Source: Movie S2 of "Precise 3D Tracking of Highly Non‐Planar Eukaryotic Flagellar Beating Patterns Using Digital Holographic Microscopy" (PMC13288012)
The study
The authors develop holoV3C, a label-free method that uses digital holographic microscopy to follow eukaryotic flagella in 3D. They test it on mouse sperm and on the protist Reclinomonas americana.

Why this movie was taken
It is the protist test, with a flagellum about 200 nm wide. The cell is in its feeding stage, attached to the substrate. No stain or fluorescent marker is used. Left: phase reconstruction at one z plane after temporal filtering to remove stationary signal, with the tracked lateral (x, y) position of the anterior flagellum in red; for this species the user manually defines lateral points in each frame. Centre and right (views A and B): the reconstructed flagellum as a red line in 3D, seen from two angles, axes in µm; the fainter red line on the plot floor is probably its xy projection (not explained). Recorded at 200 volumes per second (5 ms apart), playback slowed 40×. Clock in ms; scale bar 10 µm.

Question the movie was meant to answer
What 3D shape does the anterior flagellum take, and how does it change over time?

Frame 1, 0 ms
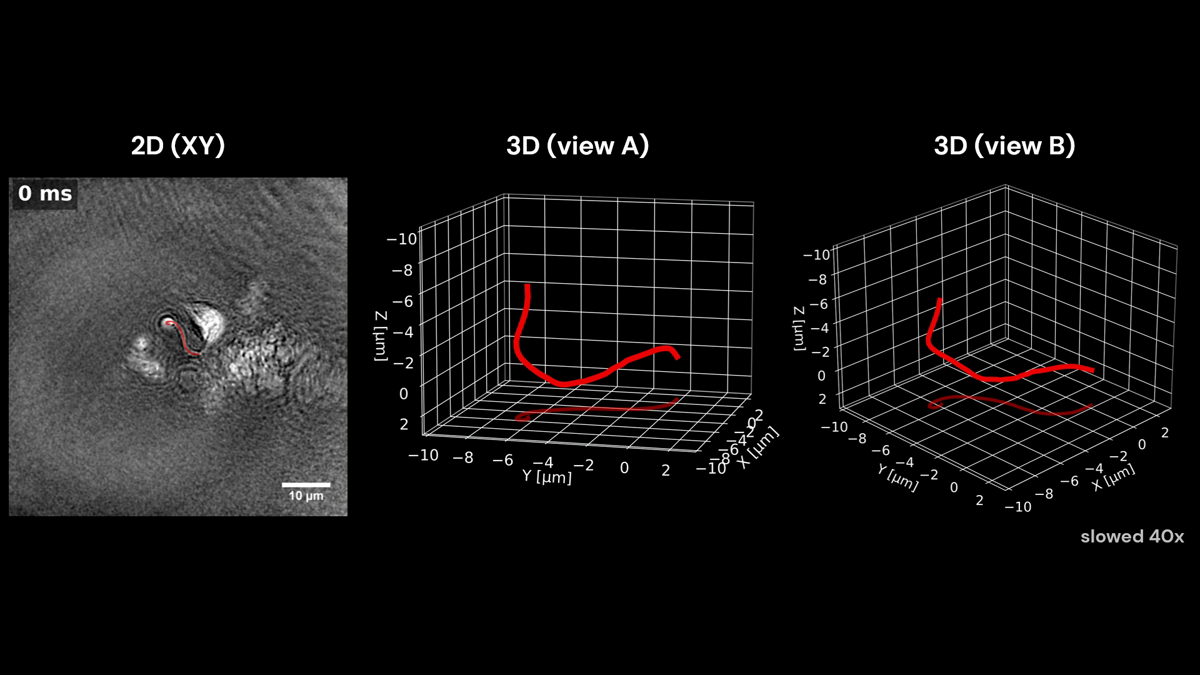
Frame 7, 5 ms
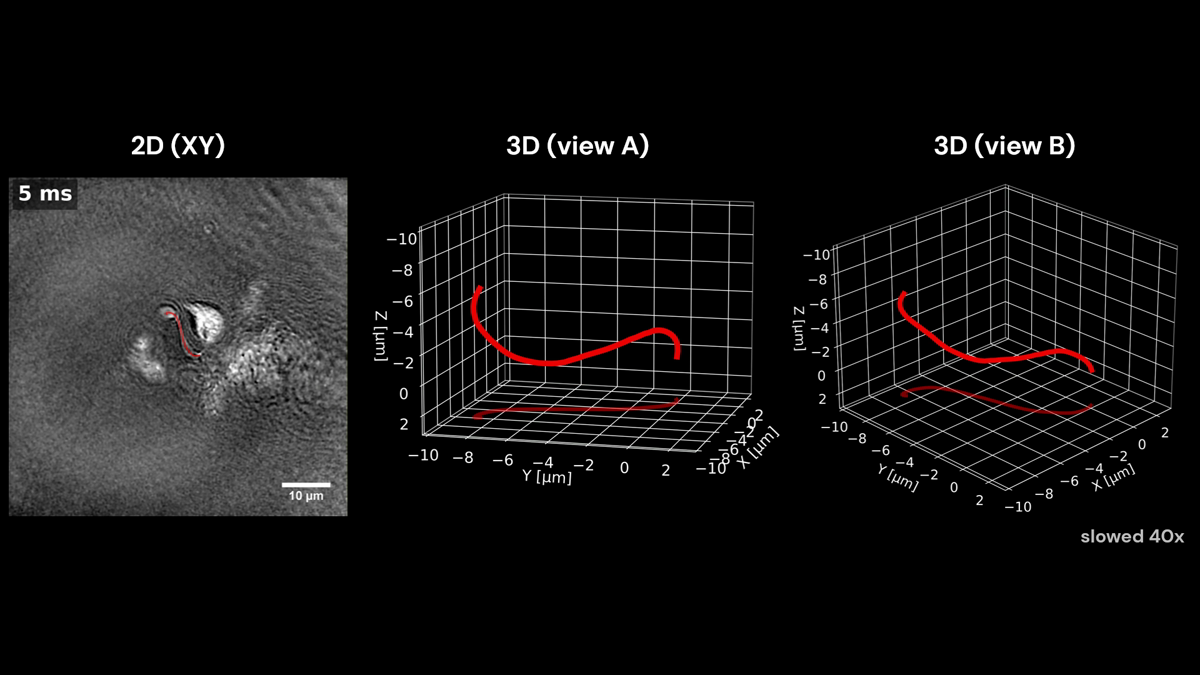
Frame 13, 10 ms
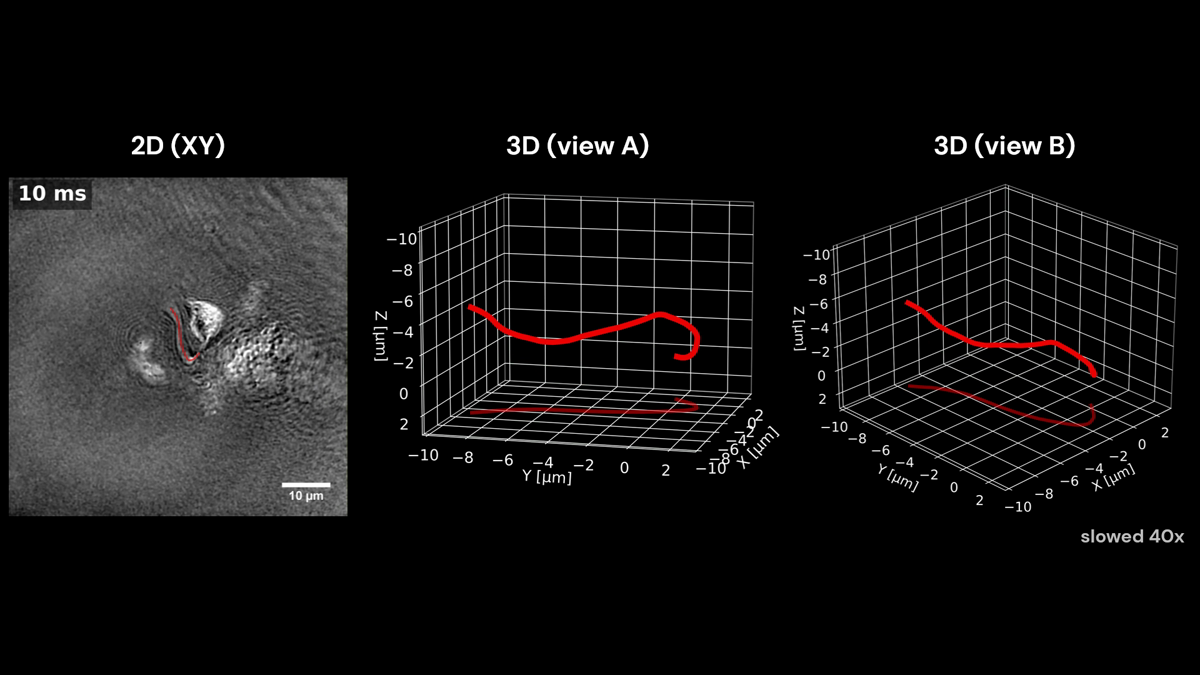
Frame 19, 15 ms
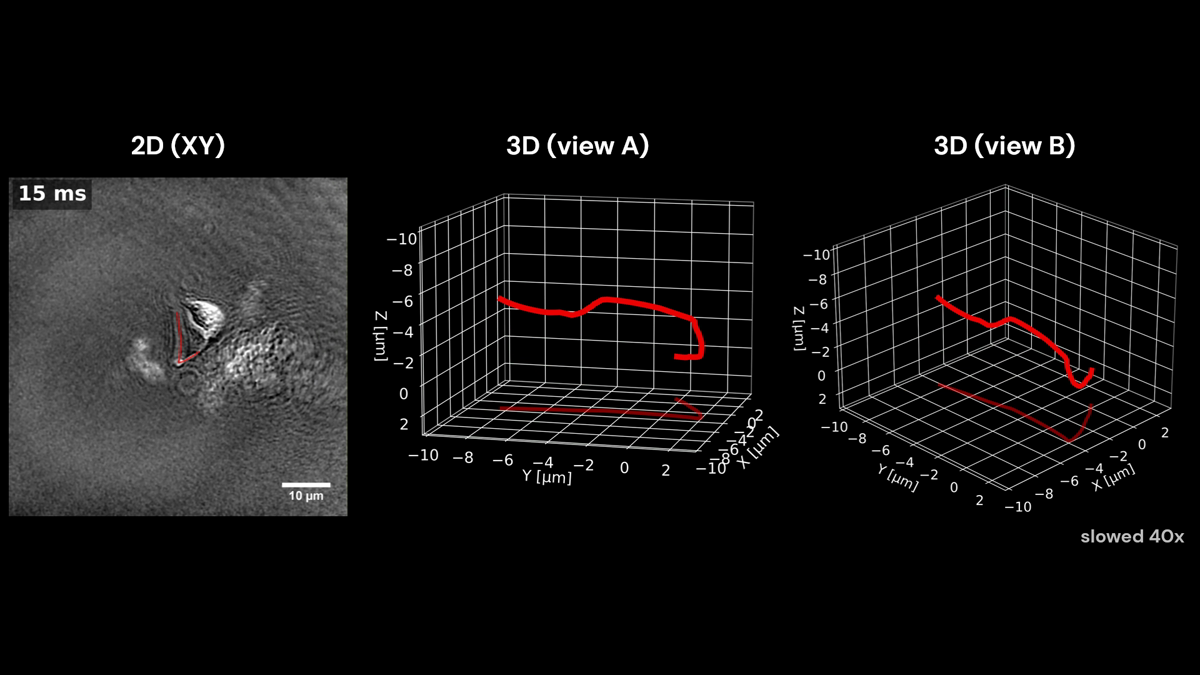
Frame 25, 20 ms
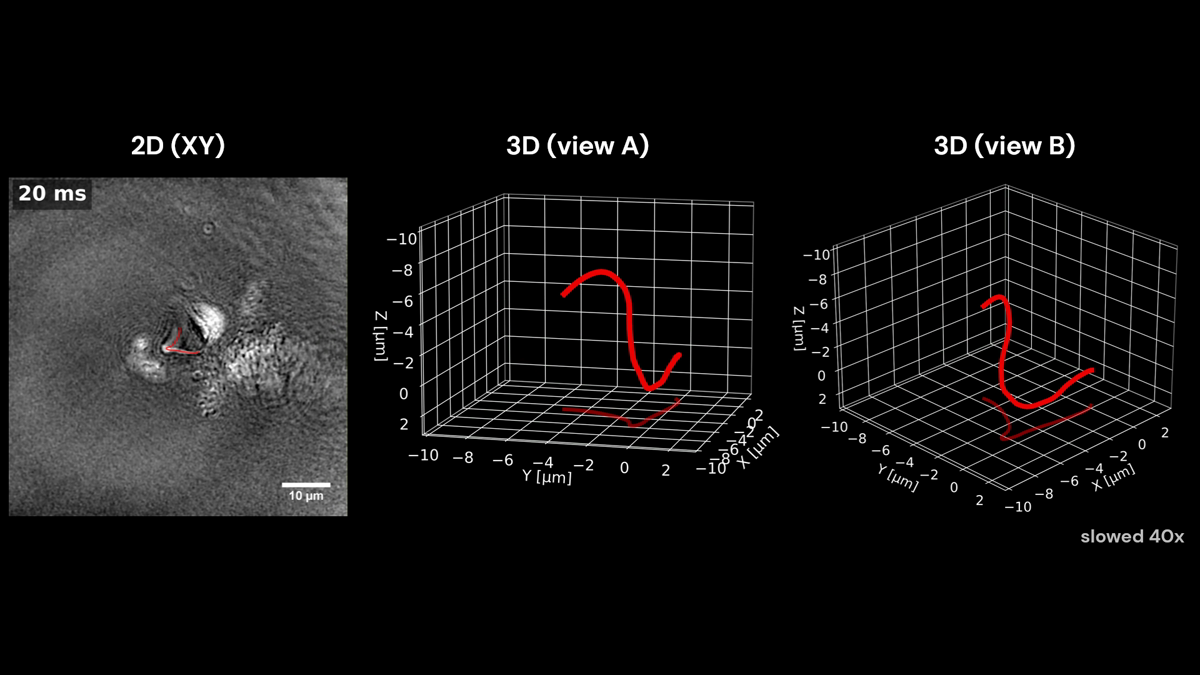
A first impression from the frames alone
The basal segment appears to sweep a cone each beat, about an axis pointing away from the rest of the flagellum. Seen: in view A (roughly the y–z face), the direction in which the flagellum leaves the traced base turns steadily one way. It points up through depth and tipward at 0 ms, straight up at 5 ms, away from the tip at 10 and 15 ms, down and tipward at 20 and 25 ms, and up and tipward again at 30 ms. At 40 ms it first dips, between its earlier phases. The floor projection keeps leaving the base toward the same x side. Inference: the basal tangent circles an axis roughly along x, while most of the flagellum extends along y, so a lasting turn of perhaps 60–90° would separate the emergence axis from the working axis. This goes beyond the notes' gyration of each level, because it puts the rotation at the base even when the rest lies near one plane. A rigidly clamped base in a planar beat should not do this. Sequential dynein activation around the axoneme, a compliant basal region or strong bending in the untraced stretch could explain it.

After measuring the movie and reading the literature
Inner flagellum circles rather than swings each beat
In the published 3D traces of one feeding Reclinomonas americana cell, over about 1.3 beats, the first few micrometres of the traced front flagellum circle one way about once per 30 ms, but the trace starts about 3 µm from the cell, so it does not show motion at the true base.

What is missing comes first. One cell and about 1.3 beats were recorded. No trace reaches the insertion, the points were placed by hand and smoothed, and the authors' coordinates and the Fig S1 picture could not be opened. Image brightness supports depth for the whole flagellum but not for its first 3 µm, and a shuffled-order test of net winding is not decisive.

Within those limits, the reader's description holds for the displayed traces. I rebuilt the nine curves in 3D from the two plotted views. One to three micrometres along the trace, the direction goes tipward, upward, away from the tip, downward and back to tipward. It moves forward in 8 of 8 steps at 1 and 2 µm, and in 7 of 8 with one tie at 3 µm, always keeping a component toward the same x side. Between 0 and 30 ms it turns about 350°, so the beat takes about 30 ms. Assumed noise rarely removes this beyond the first half micrometre, where it often does. In mouse sperm the same simple measure stays within about 10°, though that movie differs in many ways. The odd dip at 40 ms does not appear in the paper's own plot; the circling does not need it.

The interpretation needs correcting. The traced base is not the base. Every curve has been shifted to a common origin, and a filament of about 3 µm joins that origin to the cell. It changes appearance in step with the beat, through motion or depth. In the image plane it points away from the tip, not along the axis the reader took as the emergence direction. A clamped insertion is therefore not contradicted. Circling with a lag appears at 1, 2 and 3 µm alike, and around its own mean direction the flagellum also winds further out, in a narrower loop, as expected of a 3D bending wave. About the fixed x axis, levels from 5 µm outward only swing, which speaks against a single shared axis. The cause, whether dynein order or a compliant base, is untested.

The paper plots these nine curves in Fig 6d and calls the beat highly non-planar, without analysing it in the passages read. The nearest result I opened is Leishmania, whose beat plane oscillates in a way that implies twisting at the base; Euglena and Pseudobodo beat as lassos. The excavate foraging paper most likely to describe this flagellum was not readable. I rate this as a plausible new case of a known kind in one cell.

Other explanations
1. Depth error near the start turns an in-plane swing into a loop (about 25%). For: manual points; Methods admit ambiguity where segments run along the optical axis; depth error quoted for sperm, not this flagellum; no brightness support in the first 3 µm; movie and Fig 6d disagree at 40 ms. Against: winding survives assumed noise at 1-3 µm and dropping 40 ms; similar shapes return one beat later (0/30, 5/35 ms); the y swing is visible in the raw image. The brightness test is itself weak there, since overlay and cell fringes interfere.
2. A true cone at a compliant insertion (about 8%). For: non-arc tangents at 1-2 µm. Against: insertion not traced; the connecting stretch keeps roughly one in-plane direction.
3. Whole-plane rotation of nearly flat shapes (included in best or rival 2). For: out-of-plane rms 0.21-0.28 µm in 6 of 9 volumes. Against: fitted normals stay near (0.8, -0.4, -0.3) except around 15-25 ms.
4. Aliasing at 5 ms (about 2%). Steps reach ~115-145°, most are under 90°, and the one-beat return is coherent.

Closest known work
Nearest opened: PMC6737910 (passages). 3D Leishmania beat at 200 Hz, near-planar in each frame with a plane that oscillates over the beat, which the authors say requires twisting at the flagellum base. Same: 3D behaviour traced to the proximal flagellum of a protist. Differs: free-swimming, other species, oscillation rather than a full turn. Left as new: one-way full circling of the proximal tangent in an attached jakobid, n=1 cell.
PMC13288012 (source, opened): same nine curves in Fig 6d, no tangent analysis.
PMC8075587 (passages): Euglena 'spinning lasso', non-planar beat with travelling torsion peaks. Differs: paraflagellar rod; no basal-tangent circling in passages read.
PMC7617974 (passages): Chlamydomonas non-planar beat, closed tip orbits, tilt ~17°. Differs: tip, not proximal tangent.
PMC8249298 (passages): human sperm non-planar beat with torsion waves. Differs: sperm.
PMC12423646 (passages): review; Pseudobodo lasso with twist-torsion waves while attached and feeding. Differs: stramenopile with stiff hairs.
PMC8048621 (abstract only): sequential doublet activation should give helical bending.
PMC11145212 (excavate foraging, 2024): not readable, so a description of the jakobid anterior beat there is not excluded.

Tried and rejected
Extra beats: none, the three loops are one recording. Reading xy from the view A floor shadow alone: too shallow. Brightness as an independent depth check: works over the whole flagellum, fails near the start. Net winding against shuffled order: p~0.12, not decisive. Following the untraced stretch: two-state profile that could be displacement or defocus. Tangents at 0.5 µm: too noise-sensitive. Steady rotation of the whole plane: not supported. A circling-to-sweep transition along the flagellum: depends on the axis chosen, withdrawn.

